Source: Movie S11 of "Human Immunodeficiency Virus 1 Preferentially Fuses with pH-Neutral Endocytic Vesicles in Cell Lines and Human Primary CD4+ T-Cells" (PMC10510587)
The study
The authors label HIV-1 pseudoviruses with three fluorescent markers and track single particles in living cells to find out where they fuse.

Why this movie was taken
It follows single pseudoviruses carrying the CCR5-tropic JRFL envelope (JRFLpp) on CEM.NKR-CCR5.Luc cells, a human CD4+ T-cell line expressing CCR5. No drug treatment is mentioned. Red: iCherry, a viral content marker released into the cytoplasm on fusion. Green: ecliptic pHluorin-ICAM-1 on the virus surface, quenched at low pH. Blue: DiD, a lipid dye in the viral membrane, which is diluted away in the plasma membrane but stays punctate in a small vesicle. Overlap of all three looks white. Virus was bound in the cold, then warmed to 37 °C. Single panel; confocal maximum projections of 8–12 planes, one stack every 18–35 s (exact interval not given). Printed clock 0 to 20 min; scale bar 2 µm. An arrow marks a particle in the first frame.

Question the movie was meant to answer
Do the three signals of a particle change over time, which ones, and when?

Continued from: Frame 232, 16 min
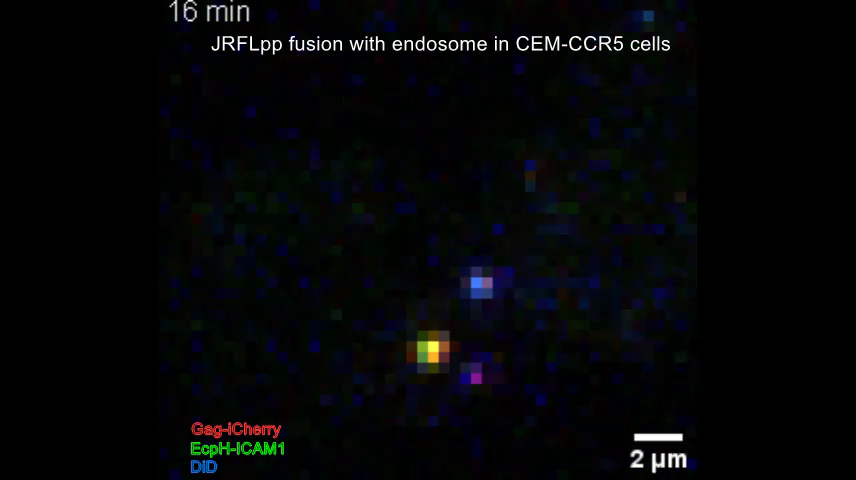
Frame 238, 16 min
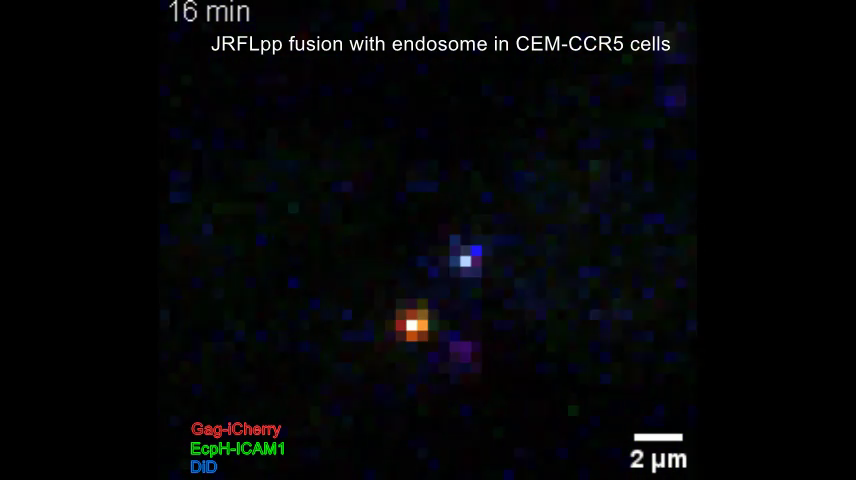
The arrowed virus has not lost its content or acidified. Its iCherry rises again to its level late in 15 min, and pHluorin-ICAM-1 is about as strong as in the last stack, so the earlier look of a pHluorin dip was mostly a change in how sharply the spot was focused. The recovered signals are concentrated in one compact spot, with a DiD-rich fringe beside it. Both iCherry and pHluorin remain below their brightest values at 15 min, but in step with each other, which does not suggest a pore. Compact DiD still argues against fusion with the plasma membrane.

All three particles shift about 1.1–1.4 µm in the same direction, leaving the virus about 3.5 µm from the bright body. Cell or sample movement explains this better than separate vesicle transport.

The bright body now shows DiD at its peak alongside iCherry and pHluorin. If this persists, a poorly DiD-labelled virus becomes more likely than an autofluorescent body, though a passing DiD spot could overlap it. The neighbour dims in both iCherry and DiD, which fits defocus better than content release.

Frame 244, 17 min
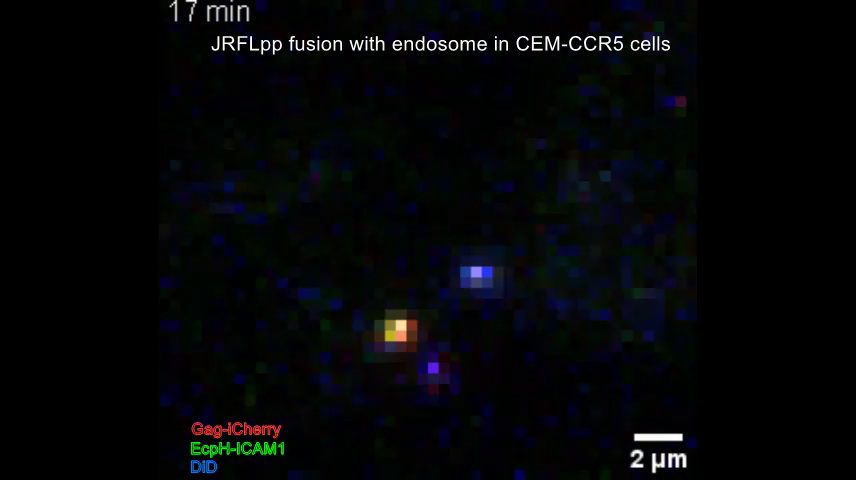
The arrowed virus still carries its content at 17 min, just as its DiD looks dominant. DiD brightens by about 15%, while iCherry falls by only about a tenth and pHluorin-ICAM-1 is unchanged or slightly higher over the whole spot. The shift toward DiD is therefore mostly a gain in DiD sampling, within the range of earlier fluctuations, and not an endosomal fusion that has begun to acidify. By comparison, in this paper's movie of endosomal fusion in TZM-bl cells the tracked virus loses about nine tenths of its iCherry from one stack to the next. A partial leak too small to resolve cannot be excluded. DiD has not spread, so fusion at the plasma membrane is not supported either.

The virus and bright body move about 0.7–0.8 µm in different directions and separate to about 4 µm, so nothing has merged. The body still shows strong iCherry and pHluorin, with some DiD at its peak, which favours a poorly DiD-labelled virus. The neighbour's DiD rebounds with some iCherry, supporting the earlier defocus reading.

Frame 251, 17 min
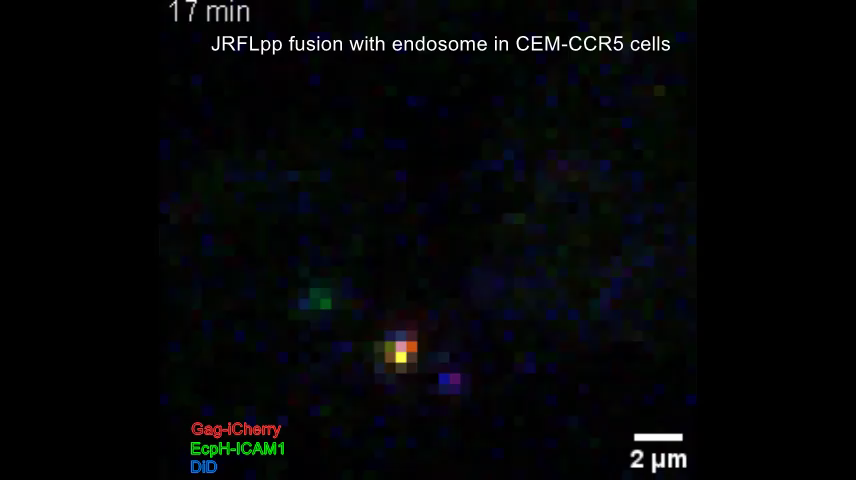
The arrowed virus vanishes within one stack, and a particle without iCherry appears elsewhere in the same stack. Where the virus lay, iCherry and pHluorin-ICAM-1 fall to background and only a faint, broad DiD haze remains, about a fifth of the earlier DiD and barely above noise. A virus fusing in place with a small endosome should leave punctate DiD there, and one fusing at the surface could leave punctate pHluorin, as in this paper's plasma-membrane movie. Losing all three fits a virus that has moved away or left the imaged volume better than either.

The new weak spot, absent from every earlier stack, lies about 6.7 µm away, beyond the bright body. Its pHluorin is nearly as strong as the virus's was, but it has almost no iCherry and only about a fifth of the virus's DiD. If it is the virus, its content left during this one stack and it travelled at about 0.3 µm/s on average. That is plausible for a motor-driven vesicle, but over three times its longest earlier step. The weak DiD could then mean defocus or dilution. An unrelated particle entering the volume remains possible. Its pHluorin shows a near-neutral surface; only its later DiD can help decide.

The bright body and neighbour keep their markers and move about 0.8–0.9 µm, so detection has not failed generally.

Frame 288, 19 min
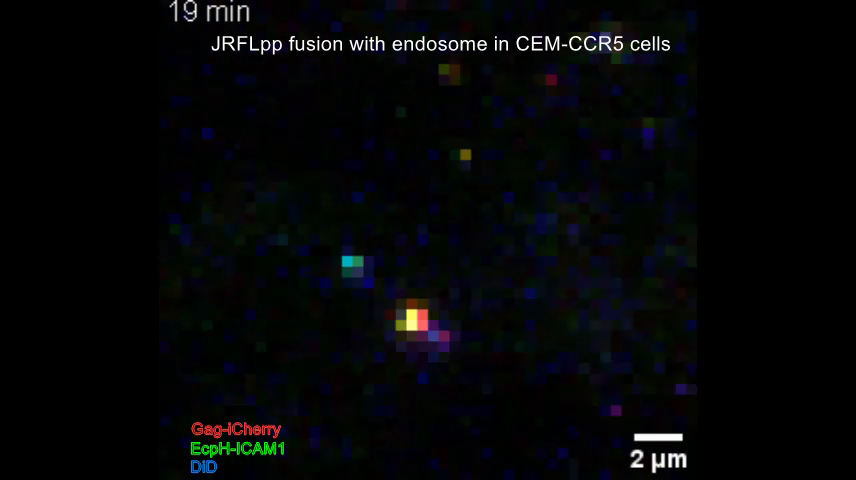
A virus-like particle that has lost, or never carried, most of its iCherry now persists for about two minutes. The weak spot from the last note keeps pHluorin-ICAM-1 at about the level the arrowed virus had, and its DiD strengthens into a compact point, rising to about half the virus's former DiD by 19 min. Its iCherry is at most a weak trace. The neighbouring bright body stays iCherry-rich throughout, so bleaching or channel failure is unlikely.

If this is the arrowed virus, it has the expected signature of fusion with a small endosome: content released, lipid held in a punctate vesicle, and a lumen still near neutral, since pHluorin was never quenched. In the paper's TZM-bl movie of endosomal fusion, the tracked virus likewise loses iCherry, fades briefly and is then found over 5 µm away with bright pHluorin and DiD. There, however, iCherry is already gone in a stack taken before the jump; here it is not. Nothing reappears where the virus vanished, which favours a jump, but identity still rests on it. A separate content-poor particle remains possible, and the pore itself was not caught.

The particle stays about 3–4.5 µm from the bright body and shares much of its motion, probably cell movement. The bright body repeatedly shows some DiD, supporting a poorly labelled, unfused virus; the dim neighbour closes to about 1 µm without clearly merging.

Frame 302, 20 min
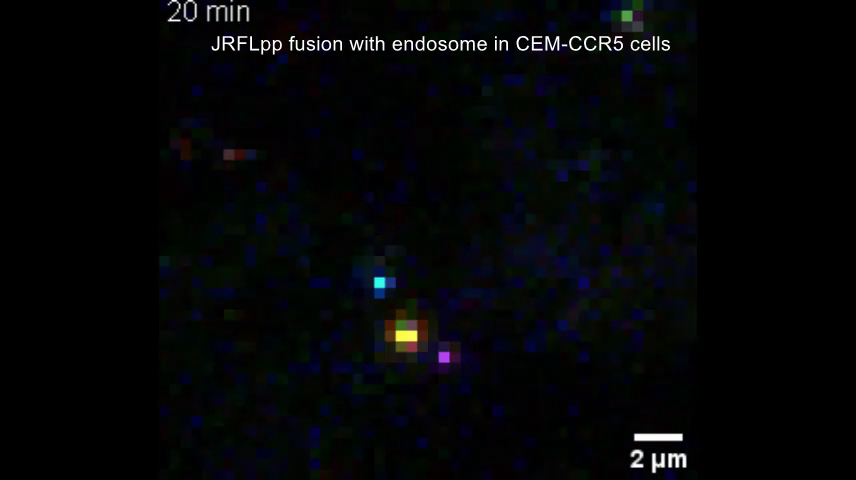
The content-free particle keeps its endosomal-fusion signature to 20 min: DiD and pHluorin-ICAM-1 both dim in one stack, then return together in a compact bright spot, still with no clear iCherry. Their joint recovery fits focus or motion, not lipid dilution or lasting acidification. The neighbour and bright body still show iCherry, so bleaching is unlikely to explain its absence.

If this is the arrowed virus, iCherry was lost around 17 min while its lipid stayed in a small vesicle whose lumen is near neutral. That suits a CCR5-using envelope, which does not need acid to fuse. Identity still rests on the unseen jump, and a second pHluorin-rich spot with little iCherry, now near the field's edge for two stacks, shows that other such particles may be present.

The content-free particle moves about 1.5 µm overall, closing on the bright body from roughly 3.6 to 2.4 µm. The two stay distinct, so this could be vesicle transport or cell deformation.

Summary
The JRFL envelope binds CD4 and CCR5, and gp41 then merges the viral and cell membranes without needing acid. Content release should remove iCherry. Compact DiD afterwards indicates a small endosome and DiD dilution the plasma membrane, as used before with JRFL envelopes on this cell line (PMC3297528). pHluorin-ICAM-1 reports pH at the viral surface. The arrowed virus held all three markers from 0 min to its last detected stack at 17 min. Its iCherry and pHluorin fluctuated, often together, so focus or motion between channels probably caused the dips; no stack shows it emptied of iCherry with its membrane markers left. The clock returned from 14 to 9 min, so that stretch was a replay. At 17 min the virus vanished, and in the same stack a particle with almost no iCherry appeared 6.7 µm away. It kept pHluorin and compact DiD to 20 min. If it is the same virus, content was released around 17 min into the cytoplasm from a near-neutral endosome. A dim neighbour and a bright body kept iCherry.

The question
Partly. All three signals fluctuate, but the only candidate lasting change is iCherry loss around 17 min. All three overlap at 0 and 5 min. At 9 min and at 16–17 min the balance shifts toward the membrane markers, but substantial iCherry remains. In the last stack with the virus, iCherry is down by only about a tenth and pHluorin is steady. One stack later, the candidate particle carries under a tenth of that iCherry, about three quarters of the pHluorin and about a fifth of the DiD. By 19–20 min its DiD has risen to about half the virus's former level and its iCherry is at most a weak trace, while nearby particles retain theirs, which argues against general bleaching. This fits endosomal fusion without lasting acidification, and resembles the paper's TZM-bl endosomal movie, in which iCherry is lost and pHluorin and DiD persist across a similar displacement. The link depends on an unseen jump over three times the virus's longest earlier step, however, and neither the pore nor the endosome is seen directly. A separate content-poor particle remains possible.

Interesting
First, pHluorin is about as bright on the candidate particle as on the virus before it vanished. The virus may fuse in an endosome before it acidifies, since this sensor is nearly fully quenched by about pH 6.3 (PMC4749635). Confidence is low because identity is uncertain. Faster imaging with ratiometric pH and Rab5 markers, with and without bafilomycin, could test this.

Second, the dim neighbour keeps iCherry to 20 min despite low pHluorin. Its pHluorin is already low in the first stack after cold binding, so it more likely carries little ICAM-1 than sits in an acidic vesicle. Its unfused state is fairly secure, its pH is not. Neutralising vesicles with ammonium chloride should restore pHluorin only if it was quenched.

Third, particles differ in marker content: compact DiD-only spots pass near the virus at 5 min, and the bright body has relatively little DiD. These may be dye aggregates or vesicles, and a poorly labelled virus or autofluorescent body. The differences are clear, their identities are not. Imaging the virus preparation on glass, and uninfected cells, would separate these.

